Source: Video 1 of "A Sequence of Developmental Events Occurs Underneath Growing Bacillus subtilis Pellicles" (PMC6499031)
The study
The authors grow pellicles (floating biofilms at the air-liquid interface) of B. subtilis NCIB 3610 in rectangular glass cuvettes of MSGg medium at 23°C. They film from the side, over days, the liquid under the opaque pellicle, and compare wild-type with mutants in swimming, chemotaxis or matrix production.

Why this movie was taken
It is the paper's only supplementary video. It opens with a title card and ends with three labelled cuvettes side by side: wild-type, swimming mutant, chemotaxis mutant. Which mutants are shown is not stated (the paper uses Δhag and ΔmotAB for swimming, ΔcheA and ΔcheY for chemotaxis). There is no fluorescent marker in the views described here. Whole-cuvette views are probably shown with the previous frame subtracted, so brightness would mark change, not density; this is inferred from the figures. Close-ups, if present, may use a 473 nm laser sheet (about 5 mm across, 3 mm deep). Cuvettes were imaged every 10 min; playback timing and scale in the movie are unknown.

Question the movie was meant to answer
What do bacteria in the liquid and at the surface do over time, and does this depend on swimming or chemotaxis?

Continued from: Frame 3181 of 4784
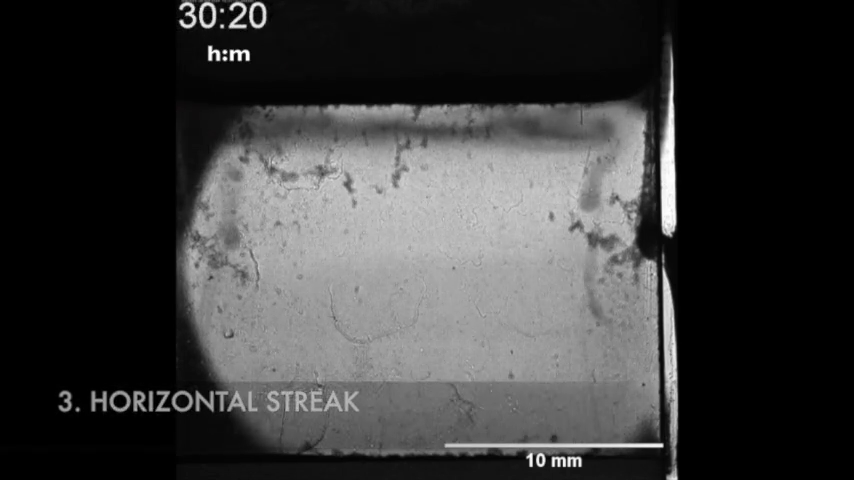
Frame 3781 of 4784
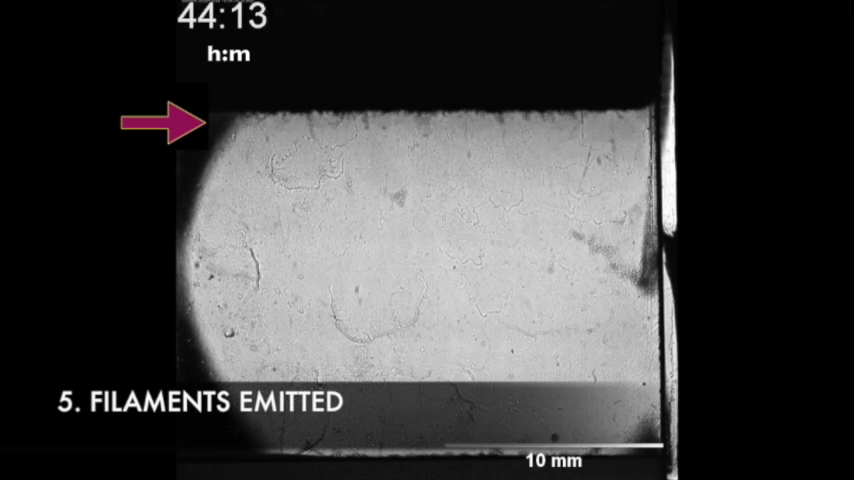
The swimmers' crowded upper layer collapses by convection. Between 30:20 and 34:53 the band breaks up, and cell-dense plumes with stalks and rounded heads fall through most of the depth, with their sites shifting from near the sides toward the centre; faint beaded traces persist to about 40 h. The liquid clears from the top down: the upper column is clear first, while the zone near the floor stays darkest and brightens last. This fits the caption's claim that plumes lower cell density. Sinking alone would only redistribute cells, so many have probably settled on the floor, starved of oxygen and no longer swimming; in other work, cells either join the pellicle or end in a sediment of mostly dead cells (PMC9005697).

Ragged projections, probably matrix-bound chains, fringe the pellicle's underside from about 30 h. Near the centre a beaded filament reaches almost 2 mm by 34–36 h, then shortens; elsewhere they stay under a millimetre, and all have shortened or faded by 44:13. I see none falling. The lower edge drops about 0.4 mm, through thickening or evaporation.

The wall patches behave differently from one another. Some pale in place, a strand 2 mm long contracts into a compact clump that slips down over 1 mm, and the mass on the nearer wall slides another 1.3 mm before paling. Loosened biofilm slipping under its own weight would do this. By 43–44 h the top few millimetres of liquid darken slightly beneath the pellicle.

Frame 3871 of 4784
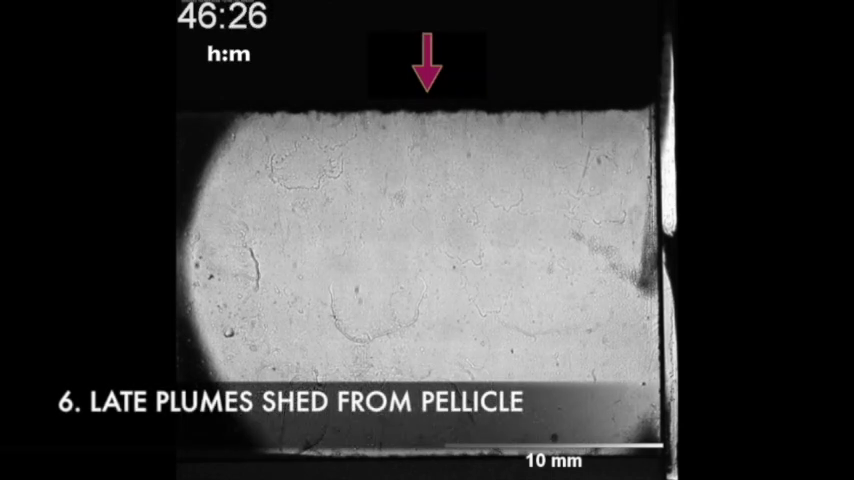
The pellicle starts to release material into the liquid: a faintly darker, mottled zone spreads down from its underside. The edge of this zone lies about 2–4 mm below the pellicle at 44:13–44:34 and about 7 mm down by 46:26, advancing 1–2 mm per hour while the deeper liquid stays unchanged. Lamp drift would dim all depths together, so cells, chains or spores leaving the biofilm are the better explanation. The descent is several times faster than the sinking estimated for single cells, which suggests clumps or many small, dilute plumes carrying their fluid with them. Within the zone lie soft clouds rather than single stalked plumes, and I cannot follow one back to a point on the underside, so the caption's wording is supported as release from above but not as discrete jets.

Over the same two hours the hanging projections fade further, leaving a blunter, scalloped underside. That fits loss of loosely held chains, perhaps part of the released material, or their absorption as the pellicle thickens. Unlike the earlier plumes, which formed from a crowded layer of swimmers, these would be fed by the biofilm itself and might need only detachment and sinking, something the swimming mutant could test.

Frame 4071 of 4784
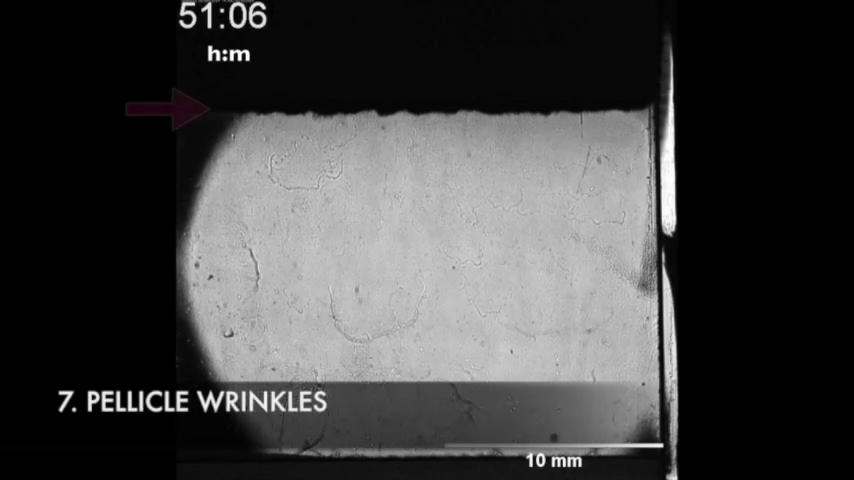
The material released by the pellicle reaches the bottom while the pellicle begins to bend as a sheet. The mottled front passes about 9 mm depth near 47:50, and by 49–51 h the whole column is patchy and slightly darker. Individual dark streaks descend within it, one from roughly 5 to 9 mm between 46:05 and 48:18, about 2 mm per hour. Slow, dilute plumes of shed cells explain this; from other work, late pellicles also release spores into the water column (PMC9005697), which are unmarked here.

Meanwhile the underside changes from fine scallops at 46:26 to broader, shallow undulations, first distinct near the middle at about 48 h and spread along more of the span by 51:06. They are a few millimetres apart and only about 0.2 mm deep, so this is early wrinkling at most. In other work, pellicles buckle because a matrix-bound, elastic film keeps growing while the walls confine it; uneven thickening could also give this profile. The earlier scalloping may therefore partly have been incipient buckling. The side-wall patch continues to pale, perhaps as attached cells disperse or lyse.

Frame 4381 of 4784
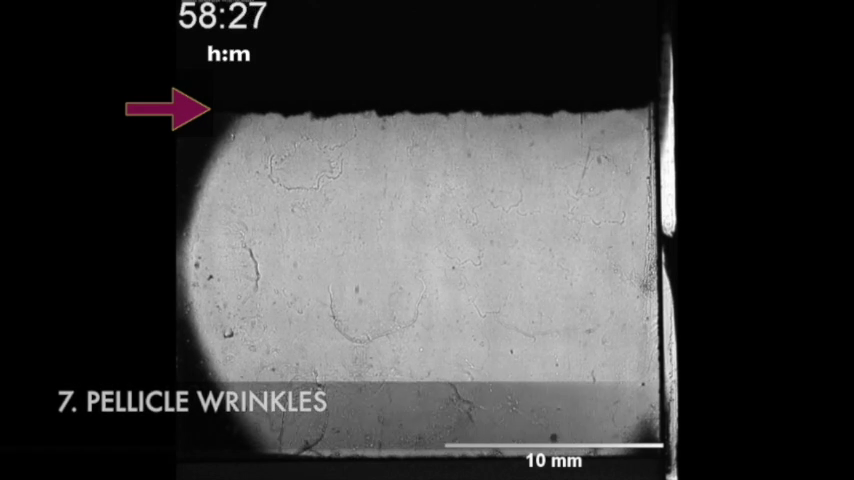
The pellicle now seems to hold its bent shape as a stiff sheet. Between 51:06 and 58:27 the undulations on its underside stay at nearly the same sites and sharpen slightly, with small notches on the side nearer the curved shadow, but they remain only about 0.2–0.3 mm deep and the lower edge barely descends. Fixed folds support a cohesive, matrix-bound film over loosely hanging chains. Slow deepening suggests growth has eased, perhaps as nutrients run low and some cells sporulate, which is unmarked here. However, a side view shows only the lowest points along the line of sight, and folds rising into the air are hidden, so true wrinkling may be greater.

Release into the liquid probably continues at a low level. Faint vertical streaks fill the column and keep changing, some descending by a millimetre or two per hour, and the liquid darkens slightly at all depths, though for the even part lamp drift is possible. A few small clumps just below the pellicle hold their positions for an hour or more and are not falling. The wedge-shaped patch beside the glass wall fades mainly before about 55 h, leaving a narrow remnant. It no longer slides, so attached cells probably disperse or lyse where they are.

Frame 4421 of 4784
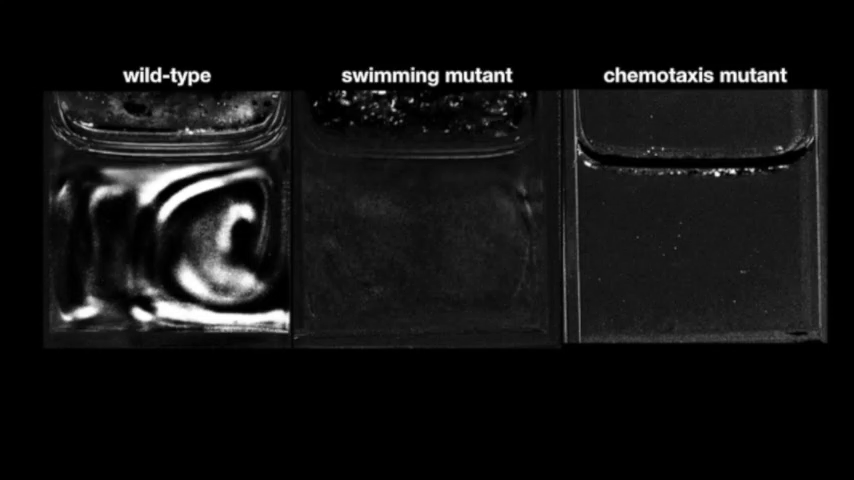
The wild-type still shows cells unevenly spread through most of their liquid, while the stills of both mutants are nearly uniform, the first support here that swimming and chemotaxis are needed for streaks. If brightness marks change between two exposures, the wild type's curved bands, large spiral and floor-hugging layer are cell-dense sheets that had been moved and rolled up by circulating flow; its large-scale contrast is at least ten times that of either mutant. The swimming mutant shows only faint mottling, and the chemotaxis mutant a few isolated specks, probably chains or clumps.

Thermal flow alone is a weaker explanation, but it could still stir the mutants unseen, because moving a uniform suspension changes nothing. Swimmers may therefore be needed mainly to create the unevenness. Age is the main caution: there is no clock. The chemotaxis mutant, with bare glass above its meniscus, a few specks and dots along the waterline, closely resembles the subtracted wild-type culture at about 11 h, before streaks appeared there. The wild type and the swimming mutant both show scattered change above the meniscus, where a film climbs in older cultures, although evaporation or shifting reflections could also do this.

Before this, the wild-type pellicle kept its folds to 59:02.

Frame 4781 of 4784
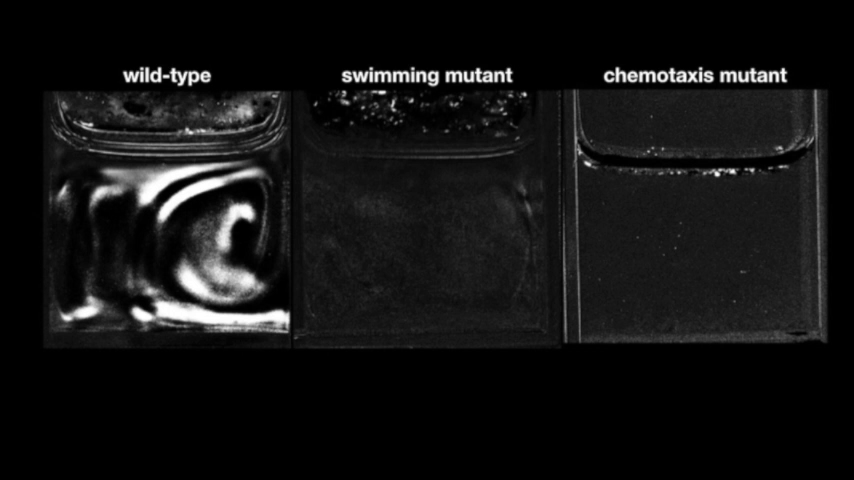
None of the three cultures changes: each strain is held as a single still, so the movie gives no later behaviour for the mutants. One still per strain shows only that something differed, or did not, between two exposures.

The caption's claim, that mutants unable to swim or chemotax lack coherent streaks, fits the wild type's bands and spiral beside two nearly featureless columns. The simplest reading is that directed swimming creates the uneven cell density that flow then draws into streaks. The comparison cannot exclude streaks in the mutants at other ages, nor separate lost direction from poor travel in the chemotaxis mutant. Chain loss, plumes, shedding and wrinkling remain untested in the mutants here, so their need for motility stays open.

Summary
*B. subtilis* combines growth, swimming and matrix production to build a biofilm at the oxygen-rich surface. In one wild-type-like cuvette shown as frame differences, moving chains and clusters peaked near 04:00–04:40 and thinned after about 05:00, the upper liquid first, probably by separation and sinking. In the other cuvette, filmed directly, cell-dense sheets curved through the liquid from about 12 h to 26 h. From 26:36 these gave way to a band about 1 mm below the surface, probably swimmers gathered by aerotaxis, above a clear zone. From 29:17 the band shed falling plumes, it broke up by about 35 h, and the liquid cleared from the top down. Starved cells had probably settled or joined the pellicle.

Short projections, which the authors call filaments, hung from the pellicle from about 30 h and shortened by 44:13. From about 44 h a faint mottled zone spread down from the pellicle and reached the bottom by about 50 h, supporting slow shedding. From about 48 h the underside undulated at nearly fixed sites until 59:02, as expected if a growing, matrix-bound sheet buckles between walls. Separate clips showed a colony sorting motility, matrix and sporulation reporters, and top-viewed cultures in which dense sheets moved in the liquid and a film became nearly opaque within about four hours.

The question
Partly answered. The sequence is well supported for the thinning of chains (frames 2301–2551), streaks and layering (2581–3181), plumes (3181–3781) and release beneath the pellicle (3781–4071), although no jet was traced to a point on the underside. Wrinkling (4071–4381) is weaker, because the undulations are small and folds above the surface were hidden.

Dependence on swimming and chemotaxis rests on one still per strain (4421–4781). Wild type has bands and a spiral; both mutants are nearly featureless. This supports swimming, probably directed, as necessary for coherent streaks. But ages are unknown, the chemotaxis still resembles the frame-difference culture at about 11 h, before streaks, and a chemotaxis mutant may also travel poorly. Whether the other steps need motility is untested here.

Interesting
First, the clear zone's lower boundary fell from about 4 to 7 mm between 26:57 and about 29 h, then stalled and faded. The fall is several times faster than my single-cell settling estimate. Swimmers within reach of oxygen may have climbed to the band, leaving immotile cells below a fixed depth; sinking chains or circulation are alternatives. Confidence is high for the movement and stall, low for the cause. Oxygen optodes and tracking of motile and non-motile labelled cells would test this.

Second, the late turbid front descended at 1–2 mm per hour, again too fast for single cells. It may be clumps or dilute plumes of cells or spores from the pellicle. Confidence is high for the descent, moderate for the source. Sampling by depth for chains, spores and dead cells, and a matrix mutant, would test this.

Third, the meniscus became shallower between about 12:20 and 14:35, before the pellicle climbed the wall, and wall patches later contracted, slid and paled. Surfactin may change wetting first, and wall biofilm may loosen as it starves. Confidence is moderate for the changes, low for the causes. A surfactin mutant and live/dead staining would help.

